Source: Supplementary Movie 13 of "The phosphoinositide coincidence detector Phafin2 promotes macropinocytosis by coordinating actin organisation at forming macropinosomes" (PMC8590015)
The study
The authors use live imaging of cultured human cells, mainly hTERT-RPE1 retinal pigment epithelial cells, to study the PH and FYVE domain protein Phafin2 in macropinocytosis, the uptake of extracellular fluid into large vacuoles (macropinosomes) that form from membrane ruffles.

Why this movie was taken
It is a membrane scission (sealing) assay. Cells stably express Phafin2-GFP (green) and are transfected with pHuji (red, labelled Phuji), a pH-sensitive red fluorescent protein displayed on the cell surface. Buffers at pH 5.5 and pH 7.5 are perfused alternately, switching every 5 s. Acid buffer quenches pHuji on membrane exposed to the medium and pH 7.5 restores it; pHuji in sealed vesicles is protected from the outside pH changes. Single two-colour panel, deconvolved, one image every 5 s, printed clock 0 to 285 s. RPE1 cells, stimulated with HGF to increase macropinocytosis, are the paper's default, but the line is not named for this movie. No scale bar is visible or stated.

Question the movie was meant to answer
How does the presence of Phafin2 on a macropinosome relate in time to whether that macropinosome is open to the medium or sealed?

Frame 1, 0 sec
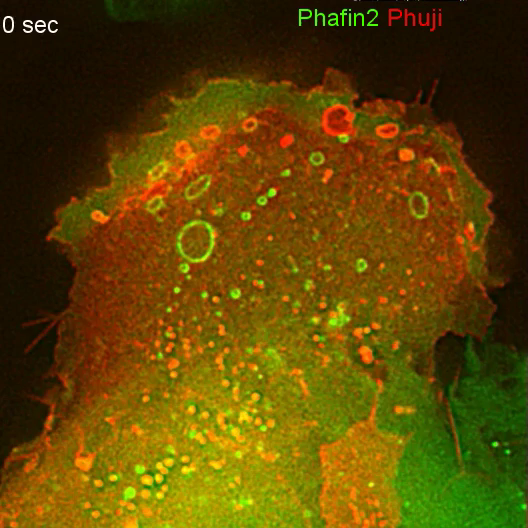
This cell drinks extracellular fluid at its broad, ruffling front. In macropinocytosis, actin-driven ruffles fold over, fuse and close into cups; the neck is then cut, and the vacuole moves inward, matures and acidifies. Phafin2 binds phosphoinositides, so its recruitment reports a change in the vacuole's lipid identity. Other work describes two phases on one vacuole: a brief coat of about 40 s on nascent macropinosomes, needing both PI3P (FYVE domain) and PI4P (PH domain), then a long-lived coat on early endosomal ones (PMC10178739). pHuji, facing the medium or a vacuole's lumen, tests for a connection outside: membrane still open should dim and recover with each buffer switch, while a sealed vacuole should ignore it.

The front already holds vacuoles in apparently different states. Just behind the leading edge, several rings and compact bodies are rich in pHuji with little Phafin2, probably recently folded surface membrane. Some neighbours carry both, and further inward a large round vacuole and several smaller ones have crisp Phafin2 coats with little pHuji, probably the endosomal phase, though position is only a rough proxy for age and a single frame cannot tell which coat is which. Weak pHuji there could reflect an acidified lumen, a connection to acid medium, or little reporter. Puncta nearer the cell body are probably older endosomes. One frame cannot establish the buffer phase or which vacuoles are sealed.

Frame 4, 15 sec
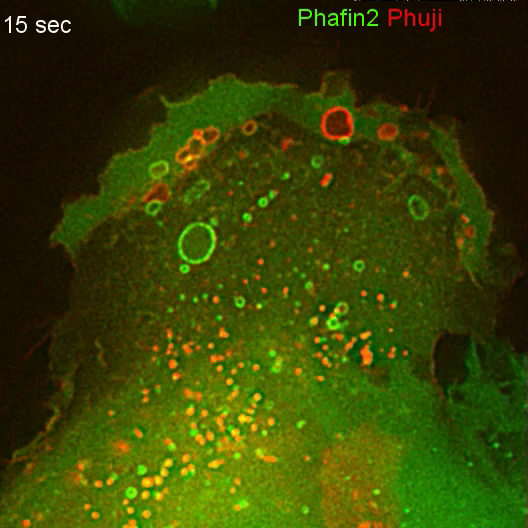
The medium at the cell surface has now turned acidic, which separates membrane still open to the outside from membrane already sealed off. Surface pHuji stays bright through 10 s, then drops sharply along the cell margin and across the cell by 15 s, while the Phafin2 signal persists, so this is proton quenching rather than bleaching or lost focus.

The large, pHuji-rich vacuole at the leading edge keeps its bright rim, as does much of the nearby cluster carrying both markers. Their lumens are probably already cut off from the medium, although the large one has almost no Phafin2, which hints that sealing can precede recruitment. On the right flank a small round vacuole also resists the acid and has no Phafin2 coat at all, so it is another probably sealed but uncoated vacuole. Several compact pHuji bodies behind the edge dim, as expected of folds still connected outside. Many deeper puncta stay bright, consistent with sealed endosomes.

The largest Phafin2-coated vacuole keeps its coat, but its weak pHuji is hard to separate from the fading surface. Because the surface was bright at 0 s, contact with acid medium no longer explains that weakness.

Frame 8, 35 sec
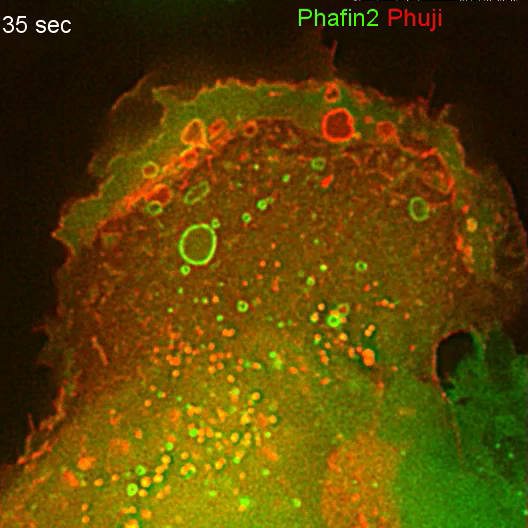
A vacuole that had been sealed without Phafin2 has now put on a coat. On the right flank, the small round vacuole kept its pHuji in acid at 15, 20 and 25 s with no Phafin2 above the cytosol; at 30 s a complete Phafin2 ring of the same size stands in the same place, and it is still there at 35 s. Recruitment therefore took 5 s or less and followed at least 10 s of acid resistance. Its pHuji does dip at 30 s, so a brief reconnection or a focus shift at that moment cannot be excluded. Other work places the first Phafin2 phase directly after scission (PMC8325962), and this fits.

The medium returns to neutral by 35 s after staying acid through 30 s, and pHuji flares back along the margin and the ruffle folds, so that membrane is still open to the outside. A small pHuji ring at the very front and a broad loop on the right flank brighten in step and are probably unsealed folds.

The large vacuole at the front stays bright throughout with almost no Phafin2. The largest Phafin2-coated vacuole stays poor in pHuji even after recovery, as expected of a closed vacuole with an acidified lumen or little reporter. In the dual-labelled cluster, neighbouring rings give way by 30 s to one larger, irregular vacuole, probably by fusion.

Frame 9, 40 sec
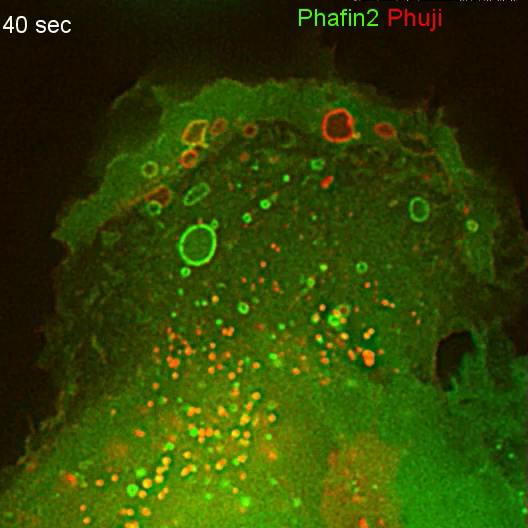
The medium has turned acidic again, and within one 5 s frame the exposed pHuji is quenched along the margin and in the ruffle folds, so this second challenge retests which vacuoles are closed. The newly coated vacuole on the right flank passes: its ring keeps distinct pHuji in full acid while its Phafin2 coat strengthens, so by now it is coated and sealed. The dip at 30 s, if it was a reconnection, did not last.

The small pHuji ring at the very front all but disappears and the broad loop on the right flank loses most of its signal, supporting the reading that both are folds still open to the medium.

The large front vacuole again ignores the acid and still shows almost no Phafin2. The irregular dual-labelled vacuole also keeps its pHuji, as does the round vacuole just behind it, which stands clear of the quenched ruffle and has little Phafin2 so far. Both are probably sealed. The tapered vacuole farther along the ruffle dims but does not go dark, so its status stays uncertain. Phafin2 coats inland hold steady through the switch, showing that they do not depend on outside pH over this interval.

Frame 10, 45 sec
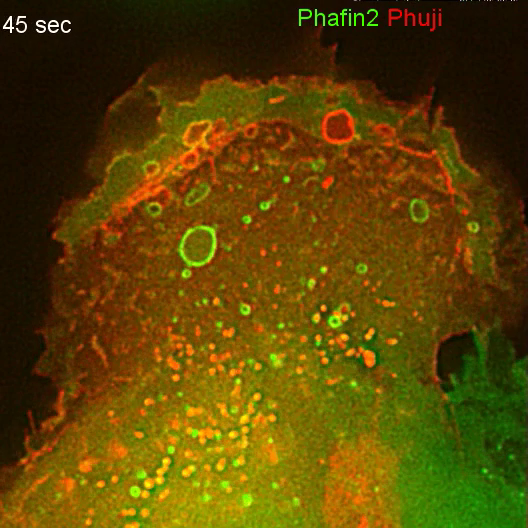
The medium is neutral again by 45 s, and exposed pHuji regains its signal within one frame along the margin, the trailing edge fibres and the ruffle folds. The loop on the right flank reappears as a continuous bright line, and a short bright fold returns at the very front, so both have now followed the buffer down and back up, as open membrane should. A thin process running inward from the ruffle, visible at 35 s and gone in acid at 40 s, also returns, so it is probably a surface-connected fold or tubule.

The large front vacuole barely changes and still lacks Phafin2, so it remains sealed but uncoated, while the right-flank vacuole's coat is still strengthening about 15 s after it appeared. The largest Phafin2-coated vacuole gains no distinct pHuji rim beyond the general surface glow, as expected if it is closed. The small Phafin2 vesicle on its flank is almost gone, leaving a slight corner; it may have fused or left focus. The recovering ruffle overlaps the tapered vacuole, leaving its status unresolved.

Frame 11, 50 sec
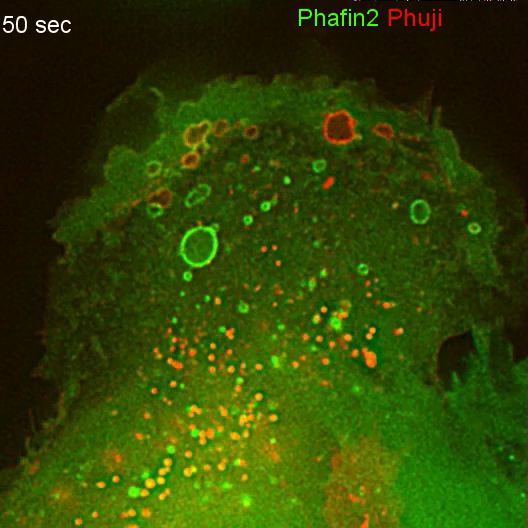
The medium turns acidic for a third time, and open membrane loses its pHuji within one frame. The margin, the ruffle folds, the short fold at the very front and the right-flank loop all fade. The thin inward process vanishes with them, which supports its being a surface-connected fold or tubule.

With the ruffle quenched, several vacuoles stand out along the front that keep pHuji rims, including the large front vacuole, its smaller neighbour and the dual-labelled group. The tapered vacuole also keeps a clear rim without the overlapping glow, so it is now probably sealed, and its earlier dimming was probably mostly lost surface signal. Like the large front vacuole, it has little Phafin2, adding a second likely example of closure before strong recruitment.

The small Phafin2 vesicle is again visible against the largest coated vacuole, so complete fusion at 45 s now looks unlikely; it probably shifted focus. The coats themselves persist, and no vacuole clearly gains Phafin2 in this interval.

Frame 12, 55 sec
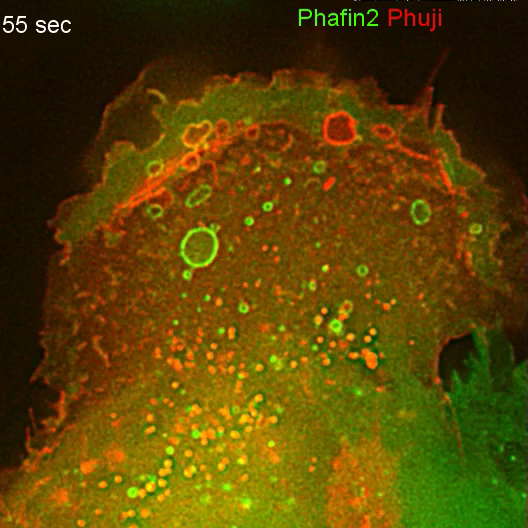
The medium is neutral once more, and membrane still continuous with the cell surface regains its pHuji within one frame, a third recovery that shows the quenching is reversible. The margin and its thin spikes, the ruffle folds and the right-flank loop all brighten. The thin inward process also returns as a hooked line, having now appeared, vanished and reappeared with the buffer, which strengthens the case that it is a surface-connected fold or tubule. A curved fold between the large front vacuole and the dual-labelled group brightens too, so it is probably also open.

The large front vacuole and its smaller neighbour keep their rims and remain poor in Phafin2, as expected of sealed vacuoles that have not yet recruited much of it. The tapered vacuole's rim persists beside the recovered ruffle. The largest Phafin2-coated vacuole gains only a faint pHuji tint matching the general surface glow, so it still looks closed. No vacuole clearly gains or loses a Phafin2 coat, suggesting that recruitment, unlike the pHuji response, is not driven by these switches.

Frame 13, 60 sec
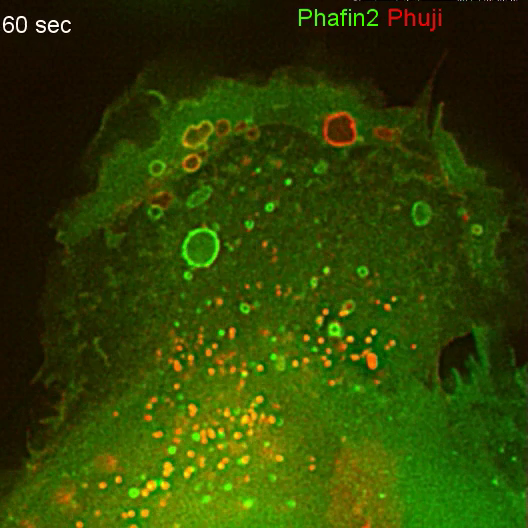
The round vacuole behind the dual-labelled group is gaining a Phafin2 coat although it has been acid-resistant since at least 30 s. In acid at 30, 40 and 50 s its rim was pHuji-rich with little Phafin2; at 60 s a distinct Phafin2 ring follows the whole rim, about double the 50 s level, while pHuji is unchanged. Both acid frames lack the ruffle's glow, so this is probably genuine recruitment after sealing, slower here than on the right flank.

The medium is acidic for a fourth time, and membrane facing it loses its pHuji within one frame. The margin, ruffle folds, right-flank loop and hooked inward process all fade. The curved fold between the large front vacuole and the dual-labelled group disappears as well, supporting the view that it is open. A compact pHuji-rich body behind the front also vanishes; it is probably an invagination still joined to the surface, although one frame cannot exclude it leaving focus.

The large front vacuole keeps a bright, nearly Phafin2-free rim. The tapered vacuole and the front vacuole's smaller neighbour dim but persist, making their sealing likely but less certain. The inland Phafin2 coats and most deep pHuji puncta remain, consistent with closed compartments.

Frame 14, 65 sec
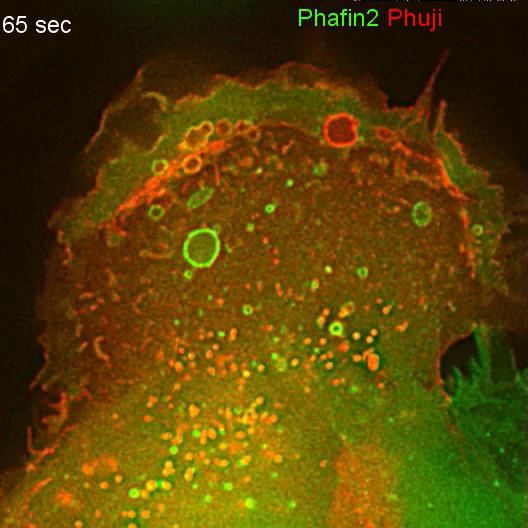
The medium is neutral again, and membrane facing it regains pHuji within one frame, a fourth recovery that spans the margin, the ruffle, the right-flank loop and many short folds along the cell's sides. The adjoining cell's fringe carries Phafin2 but shows little pHuji recovery, probably because that cell expresses little or no reporter.

The compact body behind the dual-labelled group returns brightly beside the ruffle, so its disappearance at 60 s was probably quenching of an open invagination rather than loss of focus. The thin inward process and the curved fold near the large front vacuole also return, again behaving as open membrane.

The large front vacuole stays bright and nearly free of Phafin2, while the largest coated vacuole still gains no distinct pHuji rim; both continue to look sealed. The irregular dual-labelled vacuole now has a more distinct side lobe, perhaps from incomplete fusion or an attached neighbour. No vacuole clearly recruits new Phafin2.

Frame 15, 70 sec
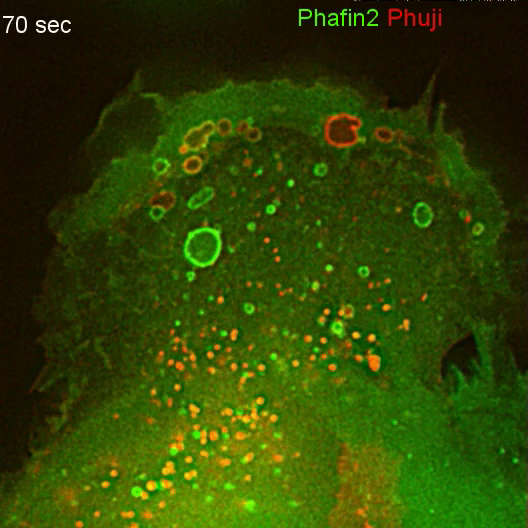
The medium is acidic for a fifth time, and membrane facing it loses its pHuji within one frame along the margin, the ruffle and the thin inward process. The short folds on the cell's left flank fade to faint Phafin2-GFP traces, so they are probably surface wrinkles rather than endocytic tubules. The compact body behind the dual-labelled group vanishes again, which strengthens its reading as an open invagination.

The large front vacuole changes shape, with a deep notch and a hooked lip on its right side, where only a small bump showed before. Its pHuji stays bright, so the gap in its outline is unlikely to be a reopened neck. The membrane is probably buckling, or a neighbouring vesicle is fusing or budding. A small Phafin2 spot sits beside the notch, but the rim itself remains largely uncoated.

With the ruffle quenched, the smaller front neighbour and the pHuji-rimmed vacuole touching a small Phafin2 ring also stand clear, both probably sealed with little Phafin2.

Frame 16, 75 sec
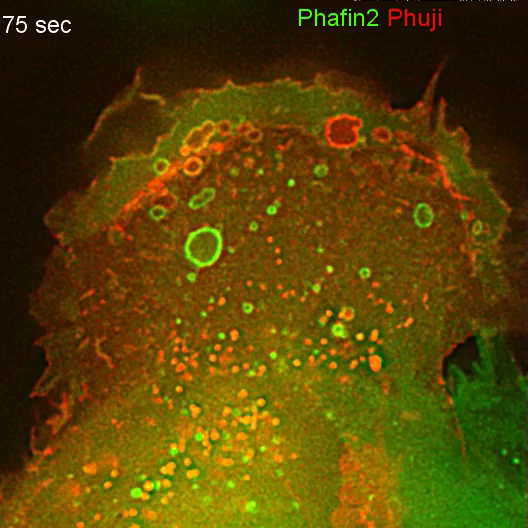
The medium is neutral again, and exposed membrane regains its pHuji within one frame, a fifth recovery along the margin and both sides of the ruffle. The short folds on the left flank recover too, supporting their reading as surface wrinkles, and the compact body behind the dual-labelled group returns, as an open invagination should.

The large front vacuole keeps its lobed outline. The notch looks shallower only because the rim and surroundings are brighter in neutral medium, so it need not be relaxing; buckling or an attached vesicle both remain possible. Its bright pHuji in the preceding acid pulse is the real evidence that it stayed sealed. The small Phafin2 spot remains beside it without spreading around the rim.

The right-flank vacuole's coat is now weakening, down by about a third from its peak near 45 to 50 s, so the Phafin2 gained there looks transient. The tapered vacuole does not brighten with the adjoining ruffle, which strengthens the case that it is closed. The largest Phafin2-coated vacuole and its inland neighbours keep their coats and gain no distinct pHuji rim.

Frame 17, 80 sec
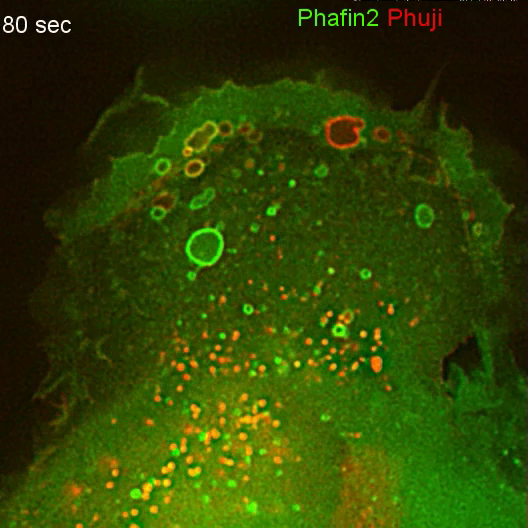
Phafin2 is building up on sealed vacuoles of the dual-labelled group. Comparing acid frames, the round vacuole's coat is now about three times its level at 50 s, and the rim of the irregular dual-labelled vacuole has also gained Phafin2 since 70 s, while both keep their pHuji. Because surface glow is quenched in both frames, the change is probably real recruitment. The irregular vacuole now has a smoother, elongated outline around one lumen, as if its lobes are rounding together after fusion. A tiny vesicle against it keeps its pHuji, so it is probably sealed too.

The medium is acidic for a sixth time, and exposed membrane loses its pHuji within one frame along the margin, ruffle and left-flank wrinkles. The compact body behind the dual-labelled group is quenched again, as an open invagination should be.

The large front vacuole keeps its bright, nearly Phafin2-free rim, so it remains closed. Its side notch and hooked lip persist, perhaps through continued buckling or an incompletely merged vesicle. The right-flank vacuole moves the other way: its coat is about half its peak, although its pHuji still resists acid. The tapered vacuole's dim rim persists, further supporting closure.

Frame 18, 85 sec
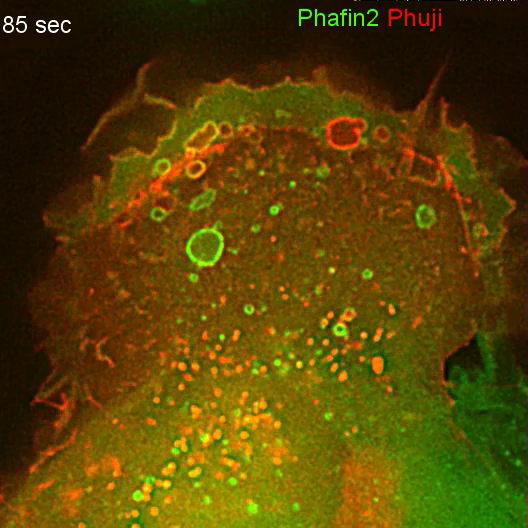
The medium is neutral again, and exposed membrane regains its pHuji within one frame, a sixth recovery along the margin, the ruffle folds, the right-flank loop and the left-flank wrinkles.

The large front vacuole stays bright and nearly free of Phafin2, adding to the evidence for a closed but uncoated stage. Its hooked lip is still drawn into a side lobe; the shallower look of the notch comes with the brighter rim in neutral medium. The tapered vacuole stays dim while the ruffle beside it flares, again as a closed compartment would. The round and dual-labelled vacuoles keep the Phafin2 they have gained, while the right-flank vacuole's coat is fading fast against a brightening surface loop.

The largest coated vacuole still gains no distinct pHuji rim. A short, Phafin2-coated extension of its rim, which reached toward the vesicle below it at 80 s, is now a stub. That vesicle has sat there as a separate body since the first frame, so it was not pinched off here; the vacuole is more probably extending and withdrawing a short tubule, or touching the vesicle, and a stalk leaving focus would look the same.

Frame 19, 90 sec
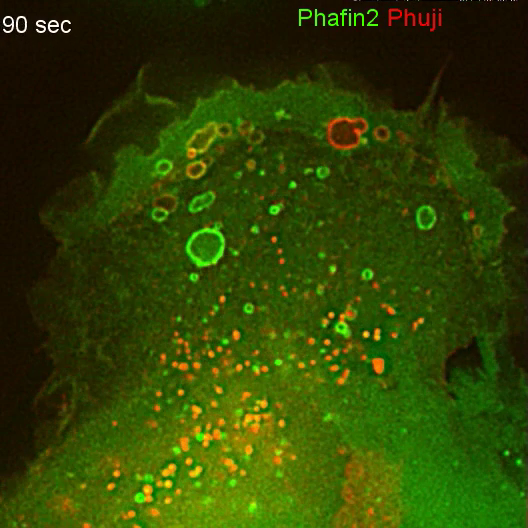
The right-flank vacuole has nearly completed a whole cycle of coating while closed. Its Phafin2 appeared at 30 s, peaked near 45 to 50 s and is now down to about a third, yet its ring still keeps pHuji in acid. A coat lasting about a minute on a sealed vacuole fits the brief first phase described in other work (PMC10178739), so losing Phafin2 does not mean reopening. The separate Phafin2 spot beside a compact acid-resistant pHuji body there has been visible since about 40 to 60 s and is not new.

The medium is acidic for a seventh time, and exposed membrane loses its pHuji within one frame along the margin, ruffle folds, right-flank loop and left-flank wrinkles. The large front vacuole keeps its bright, nearly Phafin2-free rim, and its side lobe is rounder behind a sharper notch. Its smaller neighbour, acid-resistant since 15 s, begins to show a faint Phafin2 rim.

The dual-labelled vacuole, the bright pHuji vesicle at its lower end and the round vacuole behind them still stand out, all probably closed. The tapered vacuole also keeps its dim rim, beside a Phafin2-coated neighbour that shows little pHuji, so adjacent vacuoles can differ in lipid identity or maturity.

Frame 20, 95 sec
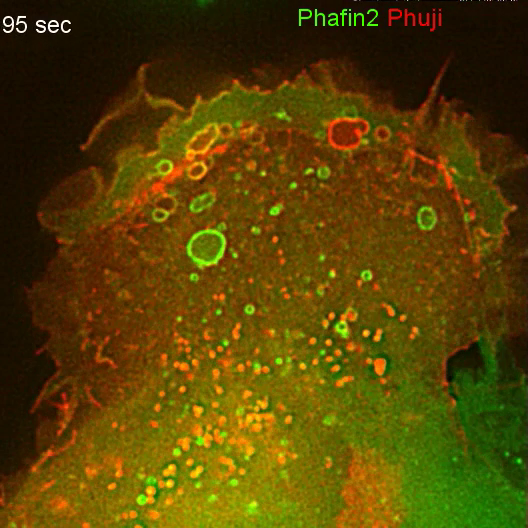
A small new vacuole comes into view against the leading-edge side of the large front vacuole, already wearing a Phafin2 ring. Nothing coated was there at 90 s, so it either has just formed and recruited Phafin2 or has moved into focus; in neutral medium its closure cannot be judged.

The medium is neutral again, and exposed membrane regains its pHuji within one frame, a seventh recovery along the margin, ruffle folds, right-flank loop and left-flank wrinkles. A thin, rounded lobe at the left edge of the front also gains a pHuji outline, so it is probably a surface ruffle rather than a sealed vacuole. On the right flank the once-coated vacuole is almost bare of Phafin2 and hard to separate from the brightening loop.

The large front vacuole stays bright and nearly Phafin2-free, with its side lobe still attached, so about 80 s after the first acid pulse it remains closed without a strong coat. It may be waiting for a further step, probably lipid conversion, or may have passed through a brief coat before the movie began. The tapered vacuole's rim now looks more evenly mixed in the two markers, but the next acid frame must show it without the surface glow.

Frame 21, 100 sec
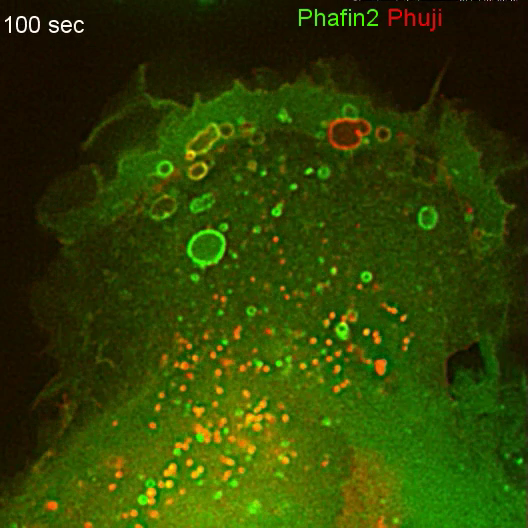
The tapered vacuole has probably fused with its Phafin2-coated neighbour. Two touching rings at 95 s are replaced within one frame by a single larger oval whose rim carries both markers, with a Phafin2-rich patch on the side where the coated ring sat. The patch and a small inward point there may be remnants of the junction, with coated membrane not yet mixed in, although overlap or a focus shift could mimic a merger. The more mixed rim suggested at 95 s is therefore no clean sign of new recruitment, because a vacuole can also gain Phafin2 by fusing with a coated one.

The medium is acidic for an eighth time and quenches the margin, ruffle and left-flank wrinkles, yet the merged rim keeps some pHuji, as expected if two sealed vacuoles joined. The small ring that appeared beside the large front vacuole now has a strong Phafin2 coat and a dim pHuji rim that resists the acid, so it was probably sealed by its first test, within 5 s of coming into view. The thin lobe at the front's left edge loses its pHuji, supporting its reading as a surface ruffle. The large front vacuole and its side lobe stay bright and nearly Phafin2-free.

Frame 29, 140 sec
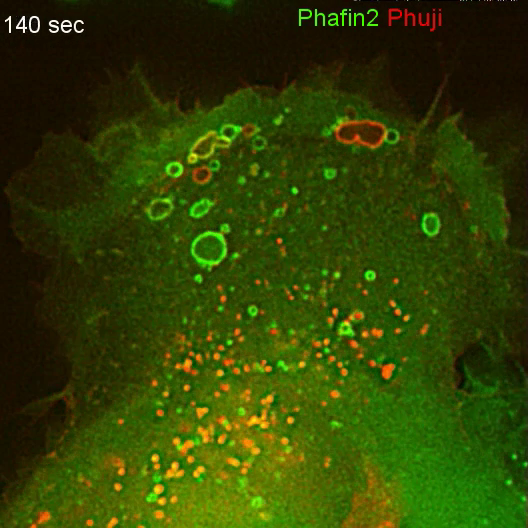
Sealed vacuoles are now losing as well as gaining Phafin2, so its coat behaves as a passing phase. The round vacuole behind the dual-labelled group peaks near 110 s, then loses most of its Phafin2 between 125 and 135 s; its pHuji, unchanged in acid at 130 and 140 s, shows that it stayed sealed. The small ring against the large front vacuole has also dropped most of its coat since 110 s, leaving a dim pHuji rim that still resists acid. These coats lasted very roughly 80 s and 30 s, and probably ended because the lipids holding Phafin2 were converted.

Conversely, the front vacuole's smaller neighbour shifts from a pHuji-rich rim, already faintly coated at 100 s, to a distinct Phafin2 ring. Having resisted acid since 15 s, it is coating long after closure, more slowly than the brief coats appeared, as expected of the endosomal phase. The small ring beside the dual-labelled vacuole gains a similar coat.

The large front vacuole and its side lobe broaden into one elongated lumen with a small notch, either fused or an infolded rim opening out, and remain acid-resistant and nearly Phafin2-free. The merged oval also stays single. At the left front, ruffles spread and curl, and their pHuji still follows the buffer, as open membrane should.

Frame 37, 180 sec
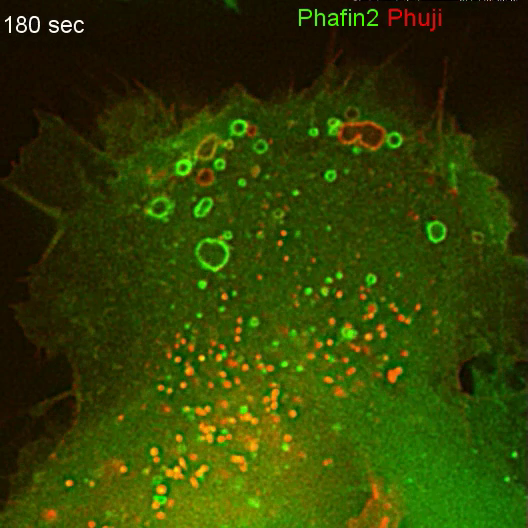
The dual-labelled vacuole is reshaping by tubulation. Its side arm extends into a narrow tail by 160 s, thins and beads by 175 s, and at 180 s a small vesicle sits apart from a compact oval. This is probably scission, a way for macropinosomes to return membrane and shrink, although a connection leaving focus cannot be excluded. Over the same 40 s the oval's rim loses about half its Phafin2 and only about a quarter of its pHuji in acid, so its coat too is fading while it stays closed.

The small ring against the large front vacuole is now nearly bare, a dim pHuji circle that resists every acid pulse from 150 to 180 s. It has thus been coated and then uncoated without reopening. The merged oval moves the opposite way, contracting and rounding as its rim becomes Phafin2-dominant in acid at 160 and 180 s; continued recruitment, lumen acidification or removal of pHuji could each contribute. Several small rings near the front, including the front vacuole's smaller neighbour, have brighter Phafin2 coats.

The large front vacuole stays sealed with little Phafin2, 165 s after its first acid test. Its notch persists. The left-front ruffle spreads into an angular, ribbed sheet whose pHuji follows the buffer, as open surface membrane should.

